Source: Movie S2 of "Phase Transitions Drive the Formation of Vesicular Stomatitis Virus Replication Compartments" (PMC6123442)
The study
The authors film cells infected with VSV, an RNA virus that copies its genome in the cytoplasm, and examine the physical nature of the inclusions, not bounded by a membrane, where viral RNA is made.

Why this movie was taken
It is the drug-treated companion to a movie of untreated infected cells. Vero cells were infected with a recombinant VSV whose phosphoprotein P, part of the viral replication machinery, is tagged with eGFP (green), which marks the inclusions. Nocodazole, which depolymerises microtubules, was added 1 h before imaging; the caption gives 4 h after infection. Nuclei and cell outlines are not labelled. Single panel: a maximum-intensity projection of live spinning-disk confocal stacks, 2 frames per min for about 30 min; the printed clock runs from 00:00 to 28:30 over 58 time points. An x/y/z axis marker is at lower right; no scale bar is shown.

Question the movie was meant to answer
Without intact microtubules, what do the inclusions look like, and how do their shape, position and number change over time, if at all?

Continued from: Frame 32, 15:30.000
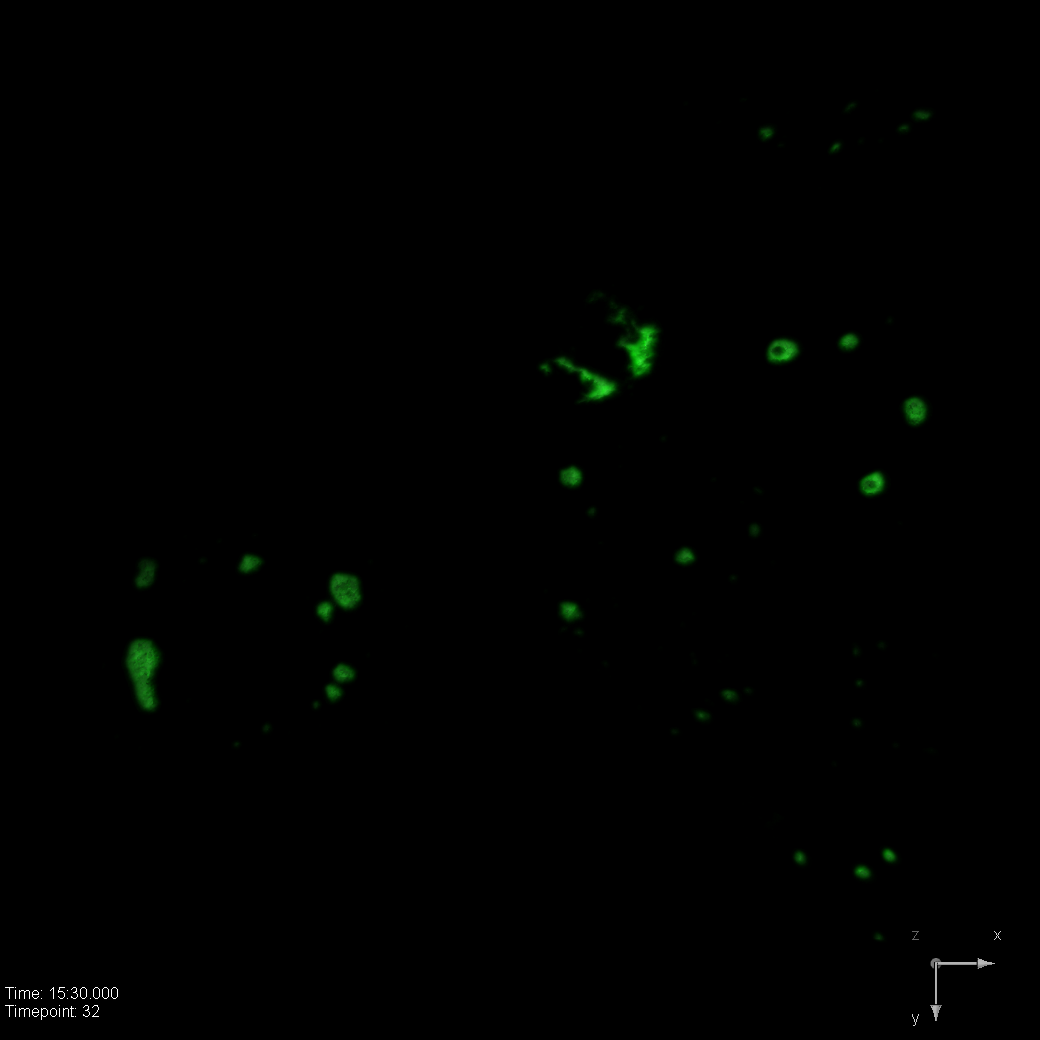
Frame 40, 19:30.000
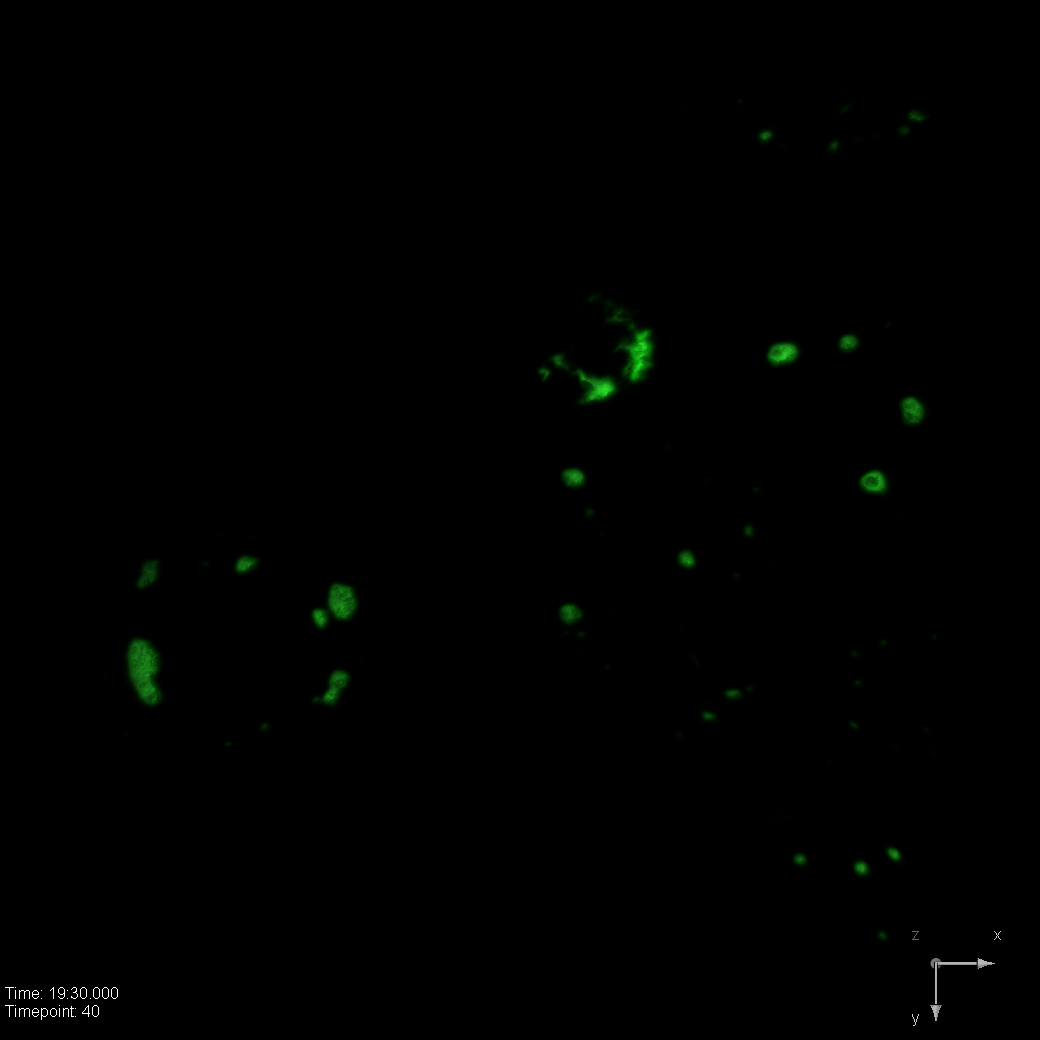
A second pair in the quiet group now joins, so fusion without intact microtubules looks repeatable. The upper of two small inclusions settles onto its neighbour, and from about 18:00 a P-rich bridge links them into one bent, still-waisted body. The large inclusion above drifts the same way with its small companion, which stays separate, so slow cytoplasmic movement could bring inclusions together. Overlap in projection remains possible for the new pair. The earlier fused club becomes a slightly shorter, more even bean, its waist fading further, as expected of a viscous liquid under weak surface tension.

In the retracting cell, the notched body's strand thins and largely breaks into faint pieces, while the remaining body becomes more compact. Residual tension, or surface tension pinching a thin thread, could do this. The largest body stays narrow and ragged.

In the neighbouring group, the uppermost ring's cavity narrows and is no longer clear at the end, perhaps closing or rotating in the projection, while the lower ring keeps its cavity.

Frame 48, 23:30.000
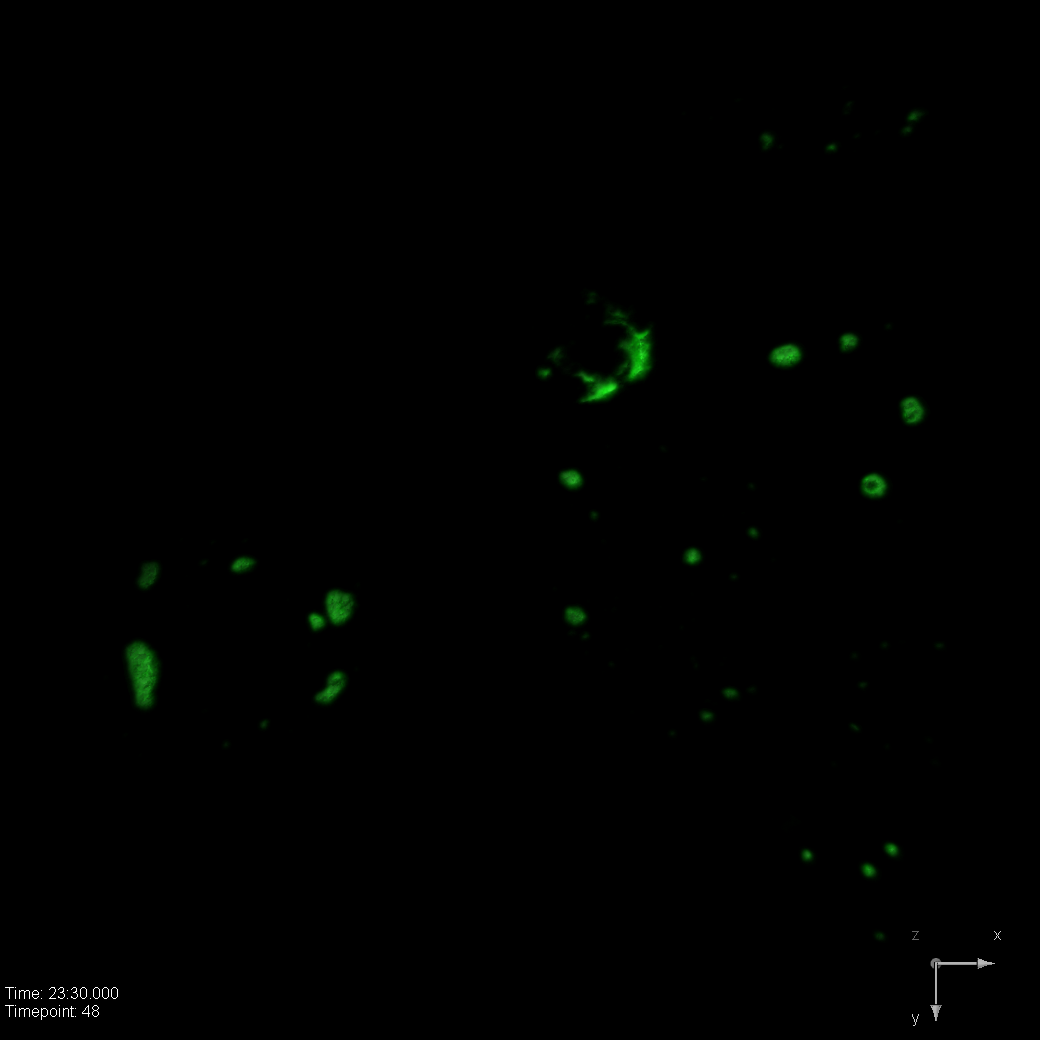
The second fusion in the quiet group nears completion and takes in a third partner. A small speck beside the lower end first shows as a spike on the joined pair by about 20:00 and is absorbed into its outline by about 21:00, so a tiny droplet also merges without intact microtubules. Most of the pair's waist fills by about 21:00, roughly three minutes after the bridge appeared, leaving a smooth, still elongated body, which makes overlap in projection less likely. The larger first pair took about four minutes. Smaller droplets should relax sooner, but so few events cannot establish that scaling. The first fused body becomes wedge-shaped rather than rounder, so slow relaxation probably competes with local forces. The large inclusion above and its companion drift together yet remain separate, so proximity alone does not ensure fusion.

In the retracting cell, the leftmost fragment gathers into a compact spot and the largest body looks less ragged, as if partly relaxing. Its notched neighbour flattens into a pointed streak that keeps a spike on one side, and faint P-rich material appears between the two without clearly joining them, so stress or confinement persists.

The lower ring keeps its cavity, while the inclusion above it develops clearer P-poor gaps. The distant trio keeps shifting in differing directions, short movements compatible with jostling or cytoplasmic flow.

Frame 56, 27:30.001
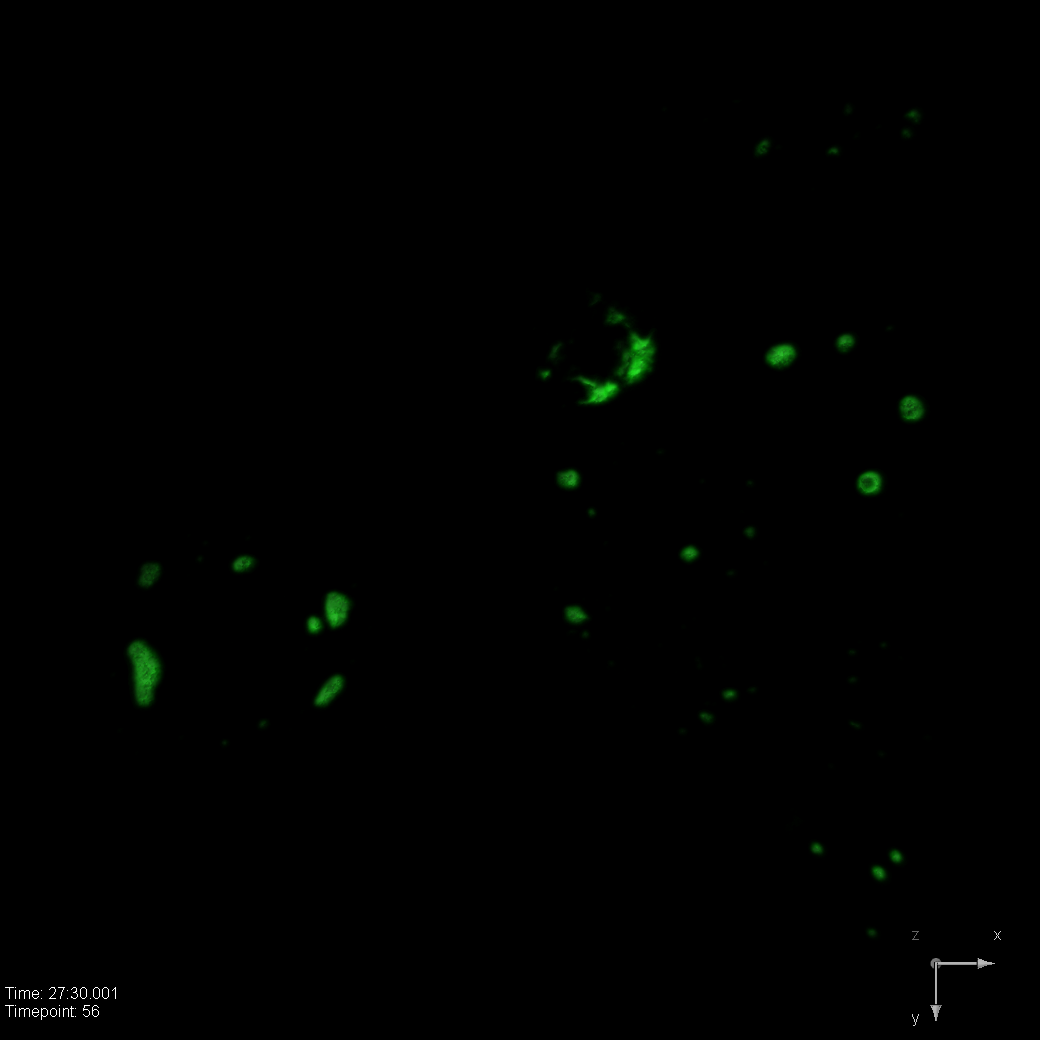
Surface tension appears to finish reshaping the second fused body in the quiet group: its last bend and waist fade into a straighter, smooth rod, which supports genuine coalescence without intact microtubules. The rod is still not round, and the first fused body stays long and slightly curved, so P-rich material fills necks faster than whole bodies relax, perhaps because of high viscosity or confinement. The large inclusion and its small companion still do not fuse.

In the retracting cell, the largest body broadens and part of its faint tail gathers into a patch, so stress may be easing there, although rotation could contribute and the ragged edges persist. The notched body hardly changes: it keeps about the same size and its forked outline, so whatever holds it stretched has not let go. In the neighbouring group, the lower ring becomes more evenly circular around its persistent cavity.

The distant trio shifts in a broadly shared direction, mostly between 26:00 and 27:00, but by unequal amounts. Two members draw closer without joining, which suggests uneven cytoplasmic flow or cell movement.

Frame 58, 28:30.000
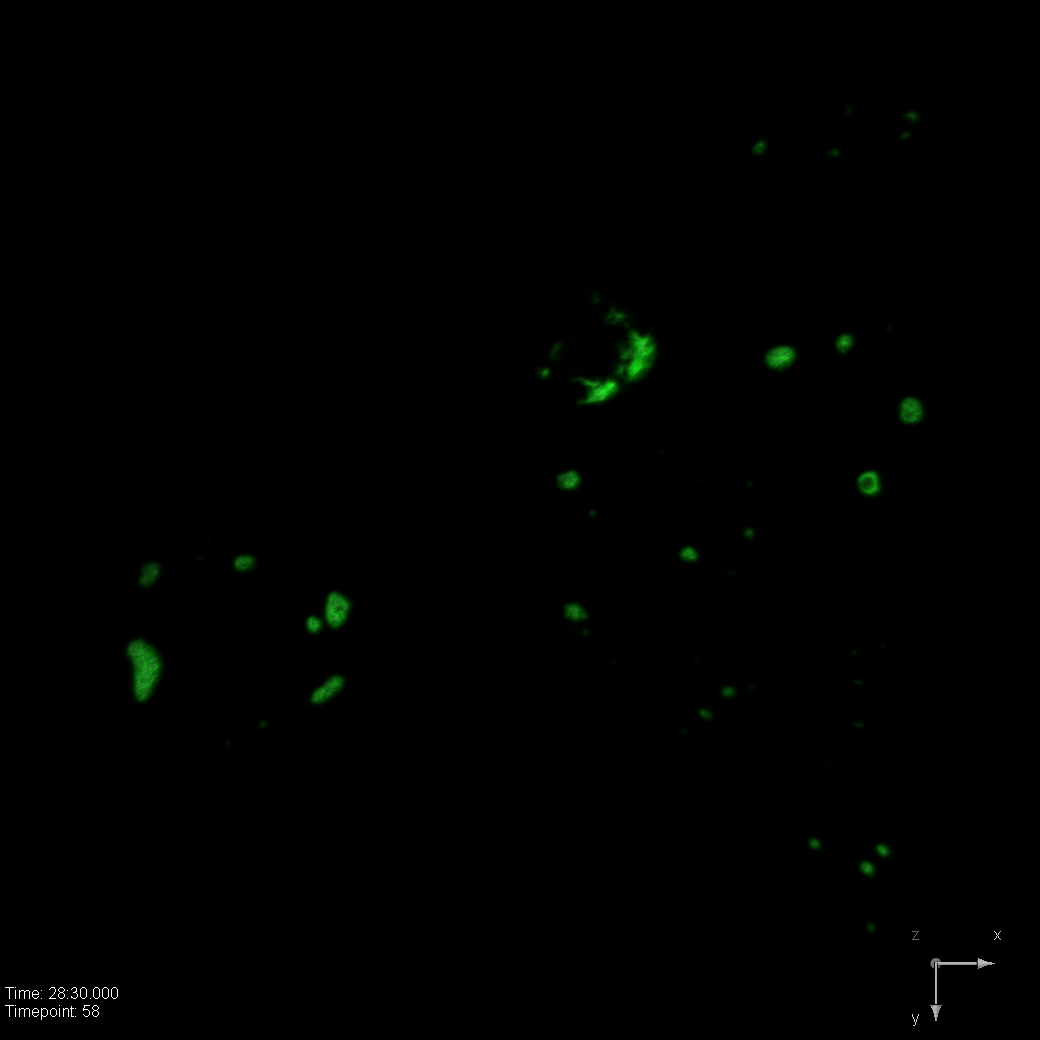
Without intact microtubules, the inclusions still deform and shift locally as the movie ends, with no new fusion. In the distant trio, the two closest inclusions move together toward the third, mostly by 28:00, keeping their spacing. The third moves less, so uneven cytoplasmic flow or cell movement is likelier than independent transport.

The lower ring keeps its cavity but becomes angular, so its circular outline at 27:30 was not lasting relaxation. The second fused body stays joined but is slightly uneven again, and the first stays wedge-shaped, so local forces probably still compete with weak surface tension. The small fused body near the middle of the field remains compact. The large inclusion and its small companion remain separate.

In the retracting cell, the two largest bodies stay ragged and forked, so strain or stiffness persists. Overall, the inclusions persist as discrete bodies. Three pairs and one extra speck have probably fused, and none of the products has come apart, as expected of slow, viscous liquids. Microtubules therefore seem unnecessary for fusion, although their effect on travel and splitting needs the untreated movie.

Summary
VSV gathers P, the cofactor linking its polymerase to the N-coated genome, into inclusions without a membrane. P-eGFP reports where P concentrates, not RNA synthesis itself. At 00:00, with microtubules presumably depolymerised, P already occupies discrete bodies, from specks to large lobed masses, some with P-poor holes. Most drift slowly and change shape. One cell probably contracts or rounds up: its four inclusions move inward from the start, faster after 03:30, then snap together between 05:00 and 05:30. By 11:30 they are sheared into ragged strands. Bulk travel has nearly stopped by 15:30, and the remains form a broken arc around a dark area, probably the nucleus, through 28:30. Elsewhere inclusions fuse. Two join by about 09:00 and their waist fills mostly by 13:30; a second pair bridges at about 18:00, takes in a small speck at about 20:00 and has largely merged by 21:00. Both products stay elongated. A small body near the middle of the field takes in its companion by 09:30 and is nearly round by 15:30. P-rich material therefore probably behaves as a viscous liquid, with surface tension competing against local cytoplasmic forces.

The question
Without intact microtubules, the inclusions remain discrete, mostly compact P-rich bodies (00:00, 28:30). Their shapes change continually. Most move slowly, often with their neighbours; the large coordinated displacement is confined to one cell (00:00 to 11:30). The number of bodies falls slightly because three pairs and one speck probably fuse; outside the contracting cell no lasting split is seen. The untreated companion movie looks different: its inclusions are longer and more branched (median length-to-width ratio 1.6 against 1.3 here), their outlines change more than twice as much between frames, and bodies repeatedly stretch into bridges and split. This suggests that microtubules help to move, stretch and divide inclusions but are not needed to hold them together or to fuse them. The answer is clear for shape and position and partial for number, since projection can hide or mimic contacts. One field per condition, different cells and no tubulin label leave the size of the drug effect uncertain.

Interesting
1. Inclusions in one cell were sheared while those elsewhere kept their form. Their P signal in the projection fell by more than a third by 07:30, though other groups stayed nearly steady, perhaps because material stacked in depth as the cell rounded, or because P was lost. Actomyosin contraction through GEF-H1 and RhoA [PMC7399486] could do this; so could rounding by VSV matrix protein [PMC4474437] or cell death. Coordinated movement is certain, the cause is not. Label actin, membrane and a viability marker, and add a ROCK inhibitor or blebbistatin.

2. Some inclusions contain P-poor cavities: the lower ring's is clear from 11:30 to 28:30, while its neighbour's closes or turns out of view. They could hold trapped cytoplasm, or RNA or protein that excludes P. The cavities are fairly certain, their contents unknown. Image N, L and viral RNA in unprojected stacks, with a cytoplasmic tracer.

3. Fused necks take minutes to fill here, and a large inclusion drifts beside its small companion without merging. Rabies virus inclusions, which share this organisation, readily fuse and round up on contact, and nocodazole leaves them fewer and larger [PMC5498545]. In the companion bleaching movie, P-eGFP returns to the bleached part of an inclusion within the short recording, so molecules exchange even where shapes relax slowly. Slow filling is fairly certain; high viscosity, a cytoskeletal or membrane barrier, or a difference in depth are guesses. Check three-dimensional distance, label actin and ER, and compare FRAP with fusion times in the same cells.

